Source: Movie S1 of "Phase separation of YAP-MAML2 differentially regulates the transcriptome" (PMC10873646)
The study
The authors image YAP-MAML2, a fusion protein that forms condensates in the nucleus, in cultured human cells. They build a chemogenetic tool, SPARK-OFF, to manipulate such condensates without mutating the protein, and use it to study the role of phase separation in transcription. Rapamycin makes FKBP and Frb bind each other, which recruits an mCherry-Frb protein to the FKBP-tagged target.

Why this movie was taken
It tests how specific the tool is, by filming a tagged and an untagged nuclear protein in the same cell. Green: YAP-MAML2 labelled by SPARK-OFF (FKBP-mEGFP-YAP-MAML2 in the main text). Red: NPM1 fused to mKO3, marking the nucleolus, not labelled by SPARK-OFF. The mCherry here is a non-fluorescent mutant, so it is not seen. Live cells, probably HEK293 (the caption says only "cells"), treated with rapamycin; the exact time of addition relative to the first frame is not stated. Single panel, one image every 20 s; no printed clock or scale bar.

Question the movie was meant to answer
How do the green and red signals behave over time in cells treated with rapamycin?

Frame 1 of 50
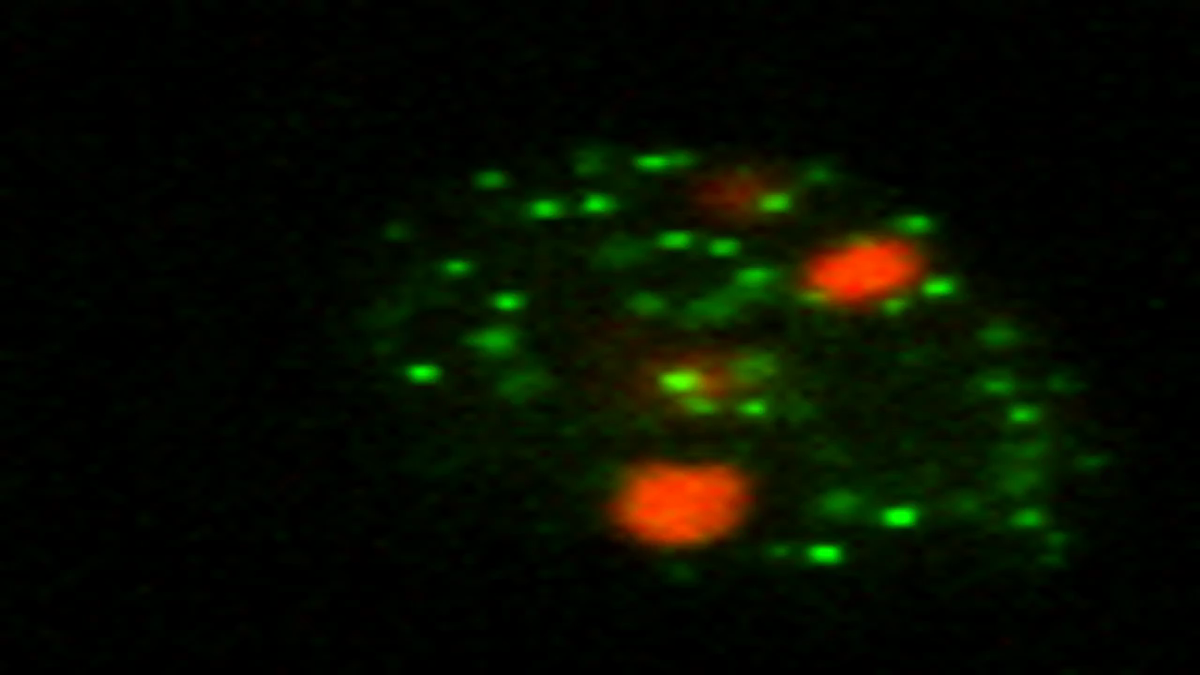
This nucleus holds two kinds of condensate side by side, and both are intact. YAP-MAML2 joins the TEAD-binding part of YAP to the activation domain of MAML2, so it can sit on YAP target genes through TEAD and drive them outside normal Hippo control. Weak, multivalent contacts between its molecules are thought to gather it into droplets. Here it forms a few dozen small puncta scattered through the nucleoplasm, over a much dimmer dilute pool; the blurrier ones probably lie out of focus.

NPM1 instead marks nucleoli, where, from other work, its pentamers bind rRNA and arginine-rich proteins to build the granular component. Two compact nucleoli are bright and two patches are faint, probably nucleoli partly outside the focal plane. YAP-MAML2 puncta border the bright nucleoli without filling them, so the two proteins occupy distinct phases.

Rapamycin should bridge FKBP on YAP-MAML2 to the unseen mCherry-Frb. Loading each molecule with a bulky, soluble protein probably raises its solubility and weakens the contacts that hold droplets together. NPM1 carries no FKBP, so it serves as the internal control for general damage to condensates. The abundant puncta suggest that rapamycin has not yet acted appreciably, whether or not it is already present.

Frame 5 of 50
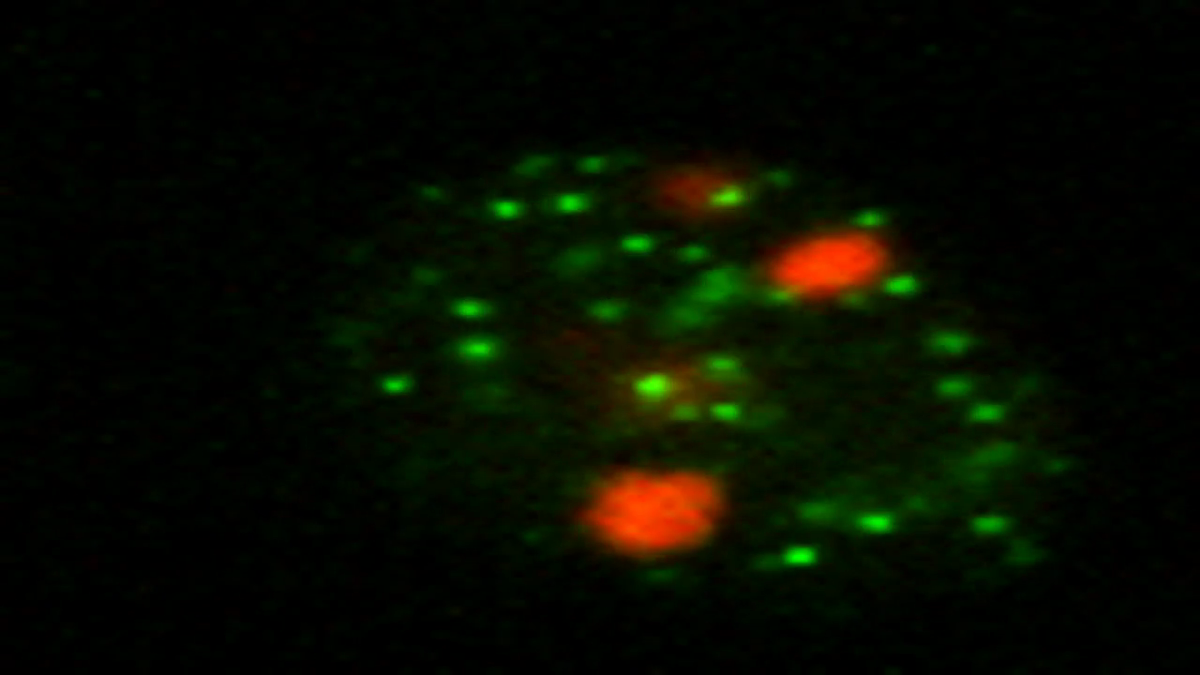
Both condensate types persist through this first 40 s (images are held over repeated frames, so times count new images, 20 s apart), and YAP-MAML2 shows no convincing weakening. Most puncta can be followed individually, keeping their places relative to each other and to the nucleoli while the nucleus shifts as a unit. The puncta are therefore not roaming freely on this timescale; they are probably confined by the surrounding chromatin, perhaps also tethered through TEAD.

Several puncta have dimmed, mainly toward the nuclear edge on the side away from the bright upper nucleolus, and one beside that nucleolus is no longer distinct. If rapamycin is already loading mCherry-Frb onto FKBP, the smallest or least stable droplets might lose protein first. However, the dilute YAP-MAML2 pool falls by about 8% instead of brightening, and the faint nucleoli also change slightly, so a small focal shift explains the dimming better than release. The two bright NPM1 nucleoli stay compact, showing no sign of general condensate damage.

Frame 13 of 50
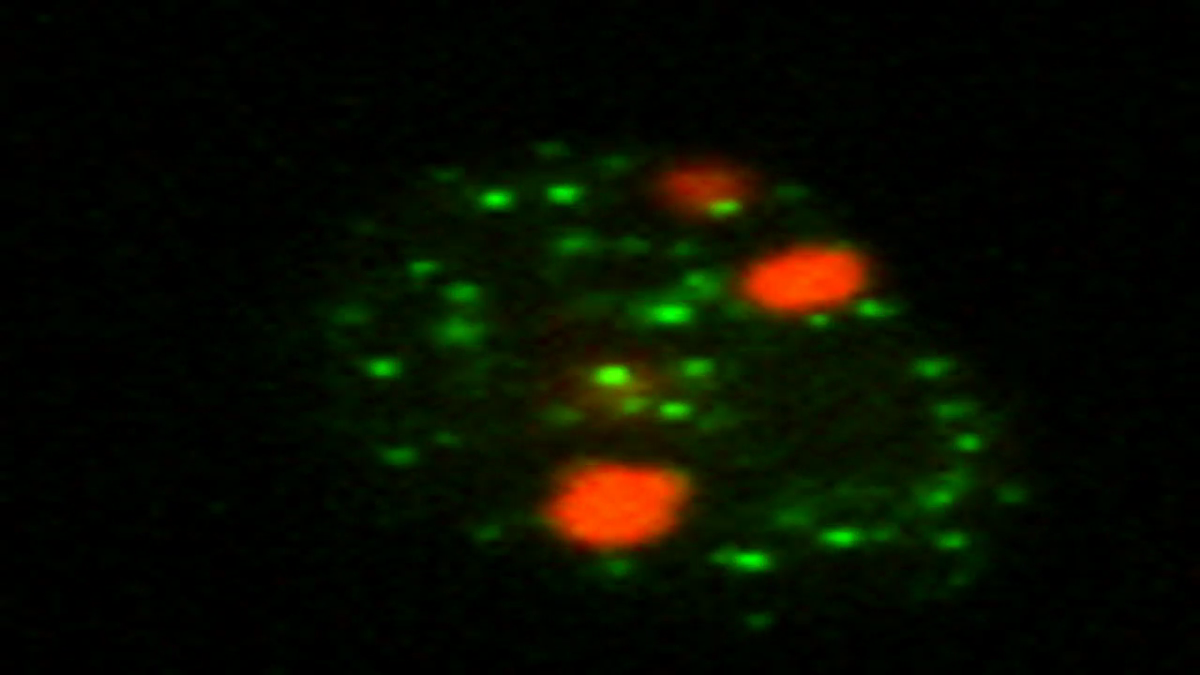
YAP-MAML2 stays condensed about 1 min 40 s into the movie, with no net dissolution yet. Most puncta remain discrete, about 50 as at the start, and the dilute pool between them is no brighter than it was then, as it should be if droplets were releasing much protein. Several puncta at the nuclear margins are now clearer while one above the bright upper nucleolus has been lost, which supports a focal change as the cause of the earlier dimming. Rapamycin may not yet have loaded enough mCherry-Frb to push YAP-MAML2 past its solubility threshold.

Beside that nucleolus, a diffuse YAP-MAML2 patch stretches out and resolves into a sharp punctum. Droplets could be coalescing there, but one moving into focus is equally plausible.

The nucleus turns by a few degrees, carrying puncta and nucleoli largely together, which supports the puncta being held by the surrounding nuclear structure. NPM1 stays concentrated in compact nucleoli.

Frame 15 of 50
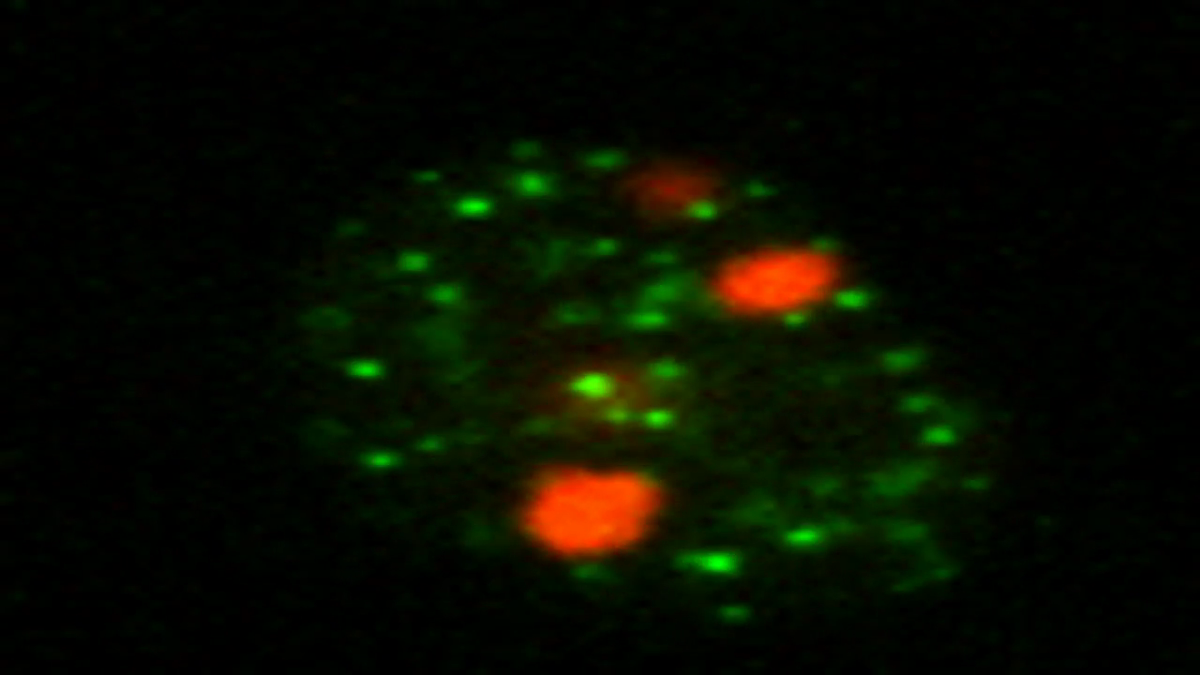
YAP-MAML2 remains condensed at 2 min, but in the 20 s since the last image some of its droplets have become less well defined. Several puncta at the lower nuclear margin away from the nucleoli, and a pair near the opposite edge, have spread into dimmer patches. This could be protein starting to leave droplets as mCherry-Frb loads onto FKBP.

Dissolution is not convincing, though. Other puncta stay sharp, including those over the faint central nucleolus; one becomes clearer at the rim of the bright upper nucleolus, and neither the number of puncta nor the dilute pool changes. The whole nucleus has shifted sideways and the faint upper NPM1 nucleolus has dimmed with the patches. NPM1 carries no FKBP, so a changed focal plane is the likelier cause.

The punctum that sharpened beside the bright upper nucleolus has weakened again, which favours focus over the coalescence I considered earlier. Both bright NPM1 nucleoli keep their size and sharp edges, so untagged condensates remain intact.

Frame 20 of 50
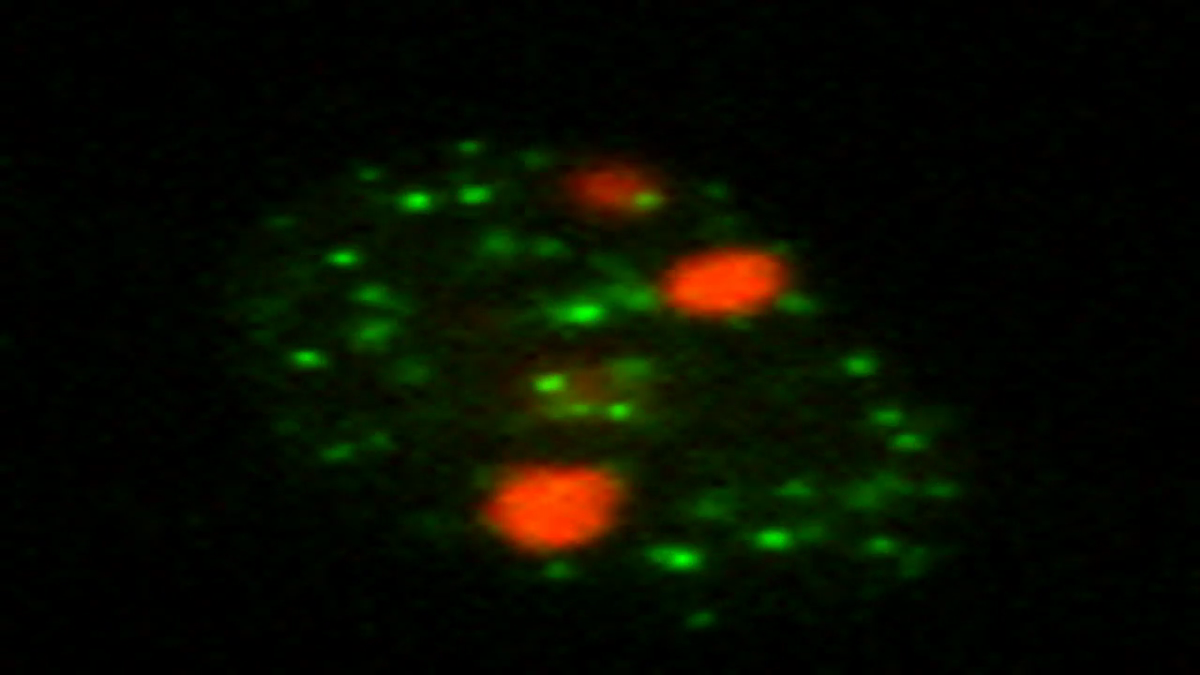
YAP-MAML2 is still phase-separated at 2 min 40 s, and its droplets change in both directions rather than dissolving together. The largest punctum over the faint central nucleolus has become smaller and dimmer, and those at the outer rim of the bright upper nucleolus have faded. On the inner side of that nucleolus a punctum has brightened, and the smeared patches at the lower margin away from the nucleoli again show discrete puncta. That recovery argues against those patches having been dissolving droplets.

The brightened punctum and its neighbour looked like one elongated body at 2 min 20 s, but two peaks can now be told apart. They probably lay too close to resolve, perhaps touching, and did not merge.

The dilute pool has not visibly brightened, so little net protein has left the condensed phase. Local loss from the central droplet as mCherry-Frb binds remains possible, but motion through the focal plane explains the mixed changes better.

Both bright NPM1 nucleoli stay compact, moving with the nucleus.

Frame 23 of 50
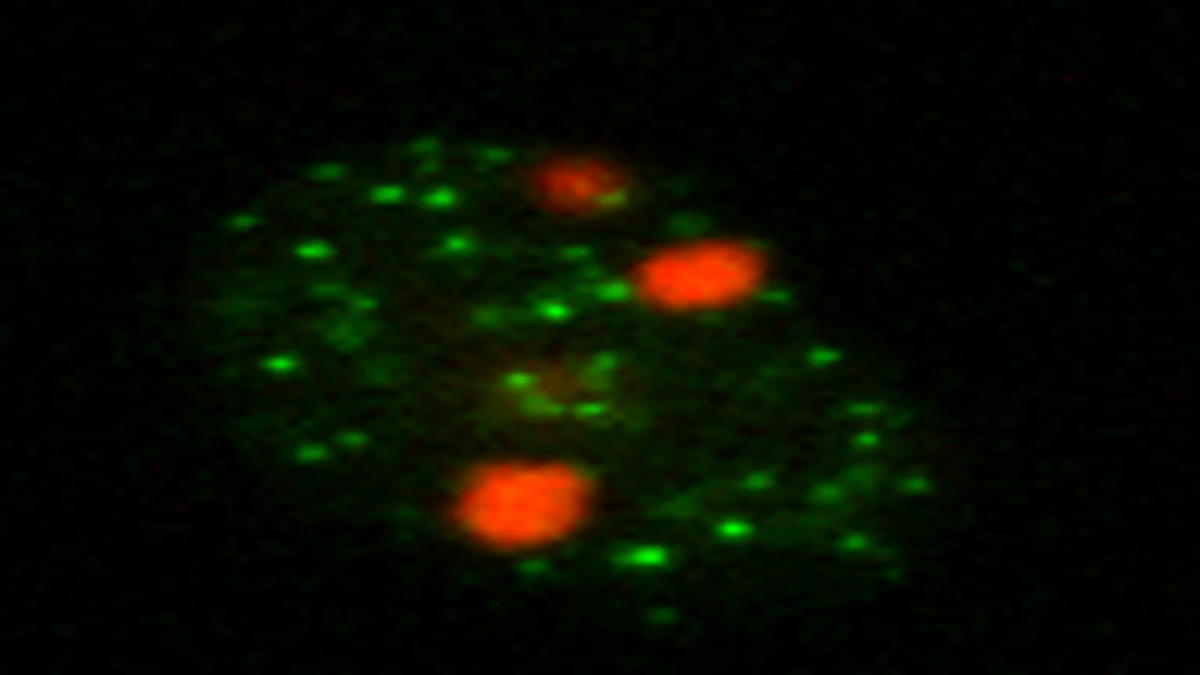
YAP-MAML2 still holds its droplets together at 3 min, though this 20 s step gives a slightly better hint of weakening. The droplets around the faint central nucleolus are dimmer, as is the one between it and the bright upper nucleolus, while the surrounding nucleoplasm is only about 3% brighter, close to its level at the start. Bright droplets giving protein up to the dilute pool is what mCherry-Frb loading should produce as it raises solubility.

The evidence is not yet decisive. Other droplets sharpen: a diffuse patch below the upper nuclear edge becomes a distinct punctum, several at that margin are clearer, and the smear touching the bright upper nucleolus resolves into separate small puncta. Dissolution would not make droplets more distinct, so focal drift as the nucleus shifts probably still contributes. A lasting rise in the dilute pool would settle it.

NPM1 stays concentrated in both bright nucleoli, with no comparable loss.

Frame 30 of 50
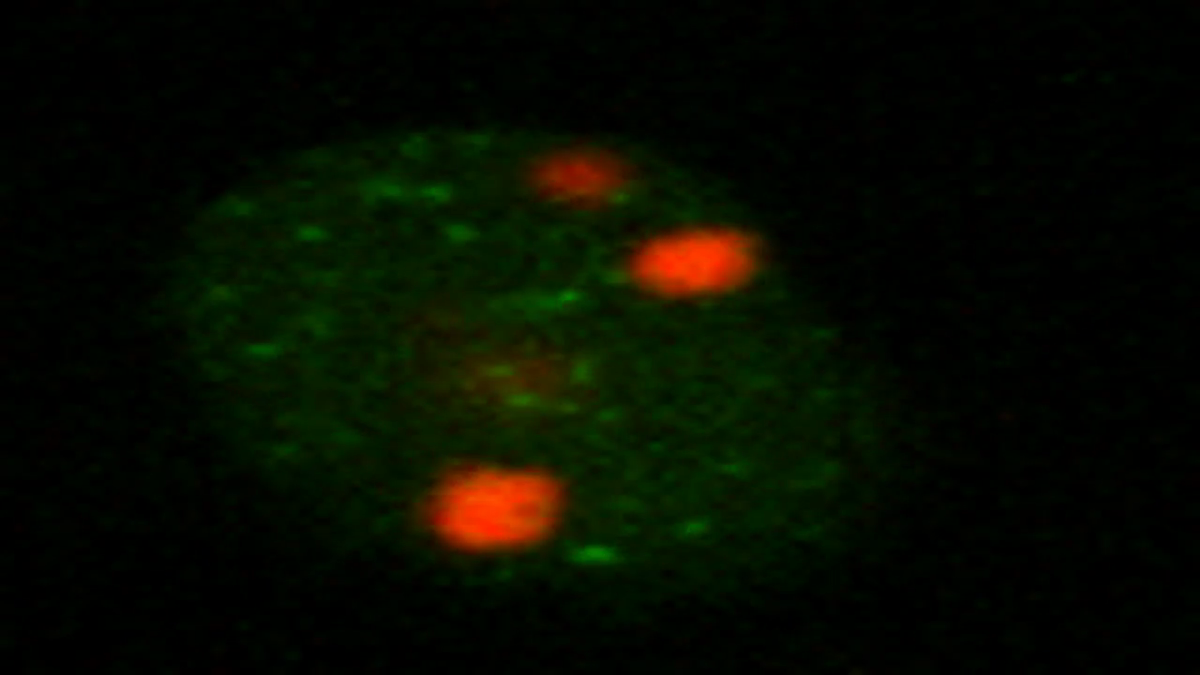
YAP-MAML2 is now dissolving: its droplets lose protein across the whole nucleus while the dilute pool rises, the signature I was waiting for. The fall is fast but progressive. Compared with 3 min, a typical punctum keeps about 80% of its contrast at 3 min 20 s, 55% at 3 min 40 s and 30% at 4 min. Meanwhile the pool brightens by about a quarter and reveals the nuclear outline. The summed YAP-MAML2 signal outside nucleoli stays within about 2%, so the protein is redistributed rather than bleached or degraded. Focal drift would not raise the pool while the bright nucleoli stay sharp.

The droplets fade in place, without visible fusion. Those along the margin far from the nucleoli are nearly gone, while remnants persist beside the lower bright nucleolus and over the faint central one. Bright and dim droplets lose similar fractions, so the brightest probably just stay visible longest.

The steep loss would fit mCherry-Frb loading accumulating until YAP-MAML2 falls below its threshold for phase separation, though the loading itself is unseen. NPM1, lacking FKBP, stays concentrated in compact nucleoli, so this is not general condensate collapse.

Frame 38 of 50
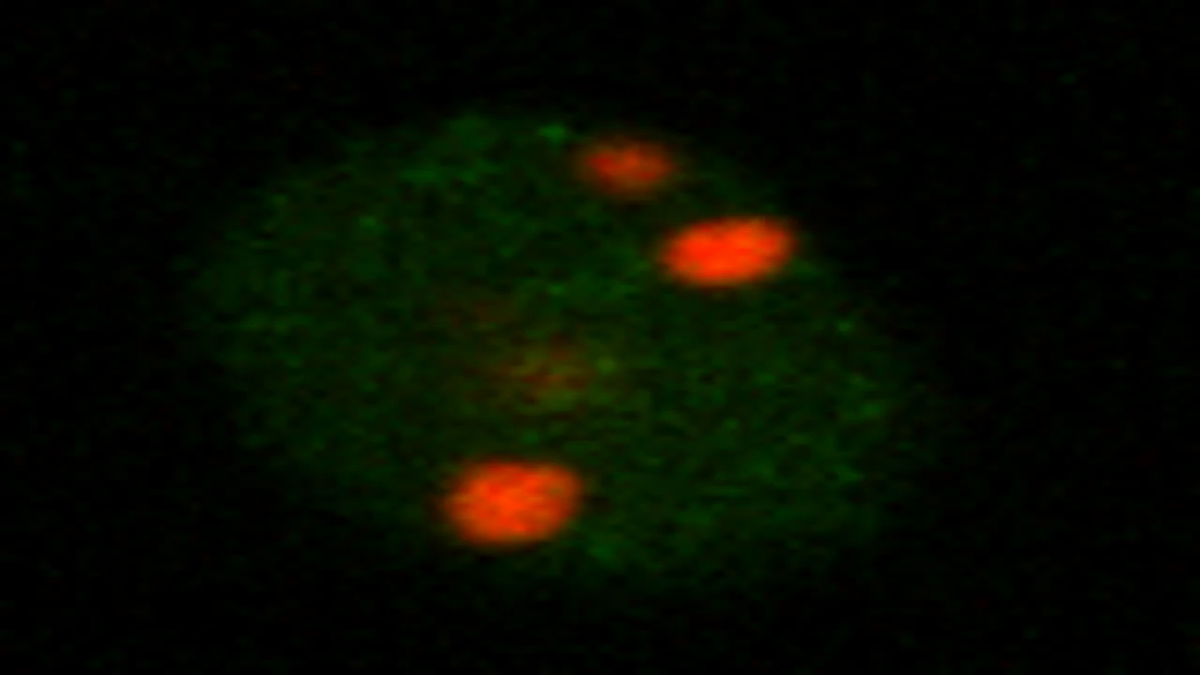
YAP-MAML2 has almost finished dissolving by 5 min, changing from separate droplets to a nearly even pool within the nucleus. Most of the remaining puncta fade by about 4 min 20 s, when the pool has also nearly reached its plateau, a further 3 to 6% up. The stragglers, at the upper margin, over the faint central nucleolus and beside the lower bright one, dim in place until only weak specks remain. The droplet by the lower nucleolus is among the last lost; it was one of the brightest beforehand, so it could lose the same fraction as others and still outlast them above the haze.

The haze stays raised, the nuclear outline remains filled and the total signal in the nucleoplasm holds steady, so YAP-MAML2 has been dispersed rather than exported or largely degraded. mCherry-Frb loading has probably brought most molecules below the threshold for condensation. The residual specks could be small clusters or chromatin-bound protein; whether TEAD binding persists cannot be seen.

NPM1 stays concentrated in compact nucleoli throughout, strengthening the case that dissolution is selective for the FKBP-tagged protein.

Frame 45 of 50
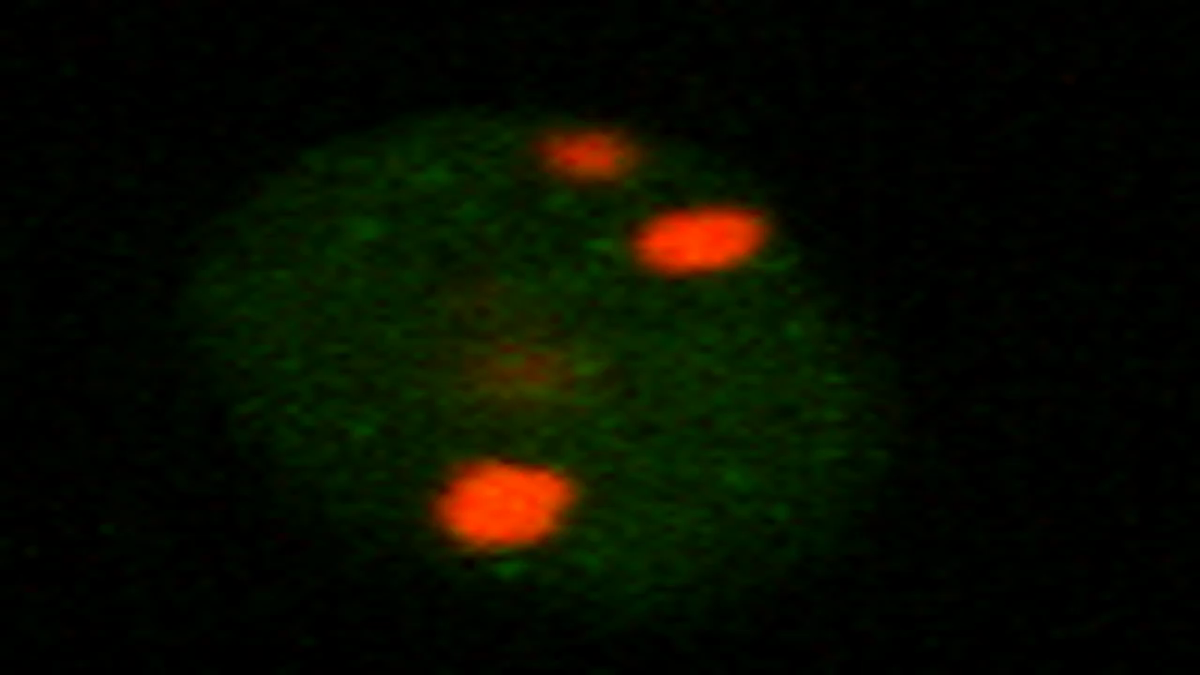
YAP-MAML2 has settled into a dispersed state, with its last droplets essentially gone by 6 min. The specks at the upper nuclear margin and beside the faint central nucleolus largely blend into the haze by about 5 min 20 s. Most faint spots seen afterwards change place and barely exceed the noise, so they give little support to the stable clusters or chromatin-bound remnants I suggested earlier. One on the side away from the bright upper nucleolus seems to reappear, so a minor remnant is possible.

The dilute pool stays about level and fills the nucleus, so the protein remains nuclear, with no obvious loss and no droplets re-forming. The rapamycin bridge between FKBP and Frb is stronger than the weak contacts that build most condensates (PMC10375881), so YAP-MAML2 is probably held soluble by mCherry-Frb rather than cycling back into condensates.

NPM1 stays concentrated in the same compact nucleoli, which shift with the nucleus. The small brightness changes in the lower one probably reflect focus. Its persistence for about 2 min after most YAP-MAML2 dispersed argues against a delayed, general effect on nuclear condensates, at least over this short span.

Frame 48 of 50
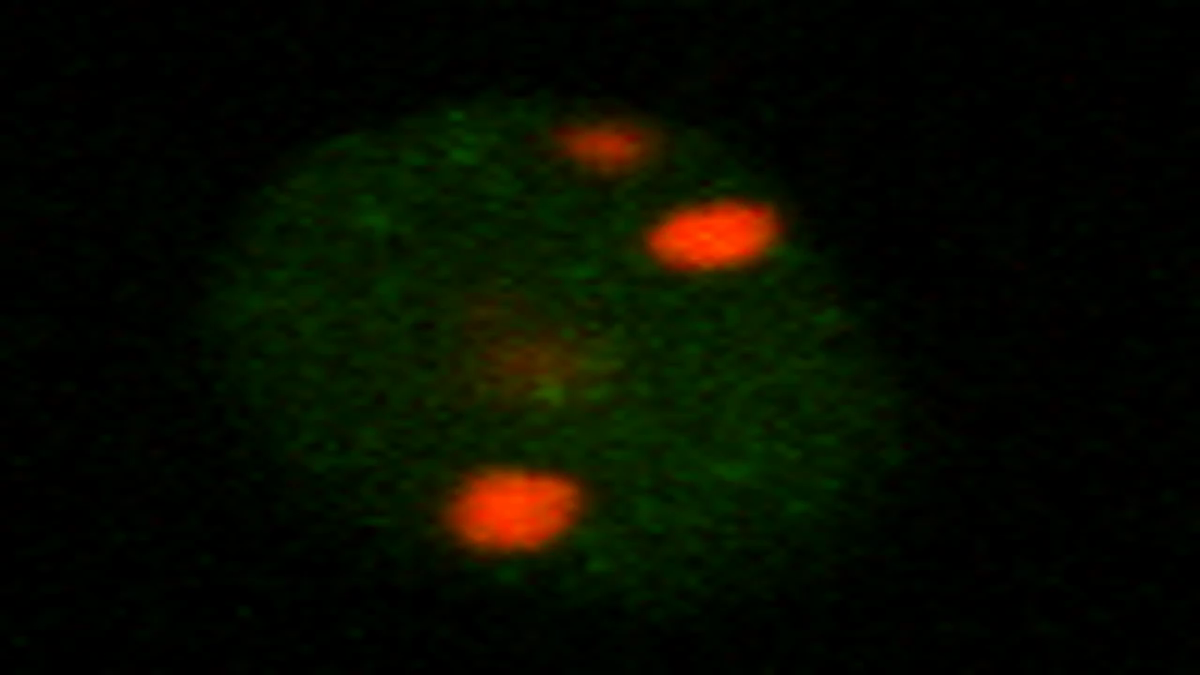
YAP-MAML2 stays dispersed to 6 min 20 s, one image later, and the system shows no sign of reversing. The dilute pool remains about level throughout the nucleus and no droplets re-form, as expected if rapamycin still holds mCherry-Frb on the FKBP tag and keeps the fusion protein soluble. A single 20 s step adds little weight to that, however.

A few faint specks remain at the limit of the noise. Those near the upper nuclear margin and the central nucleolus differ between time points, but the one on the side away from the bright upper nucleolus again seems to move with the nucleus. A minor clustered or chromatin-bound remnant is therefore possible, though not established.

NPM1 remains concentrated in its compact nucleoli. The smaller upper one dims slightly as the nucleus shifts, probably through focus, while the two bright ones keep their sharp outlines, so the untagged condensates still show no delayed dissolution.

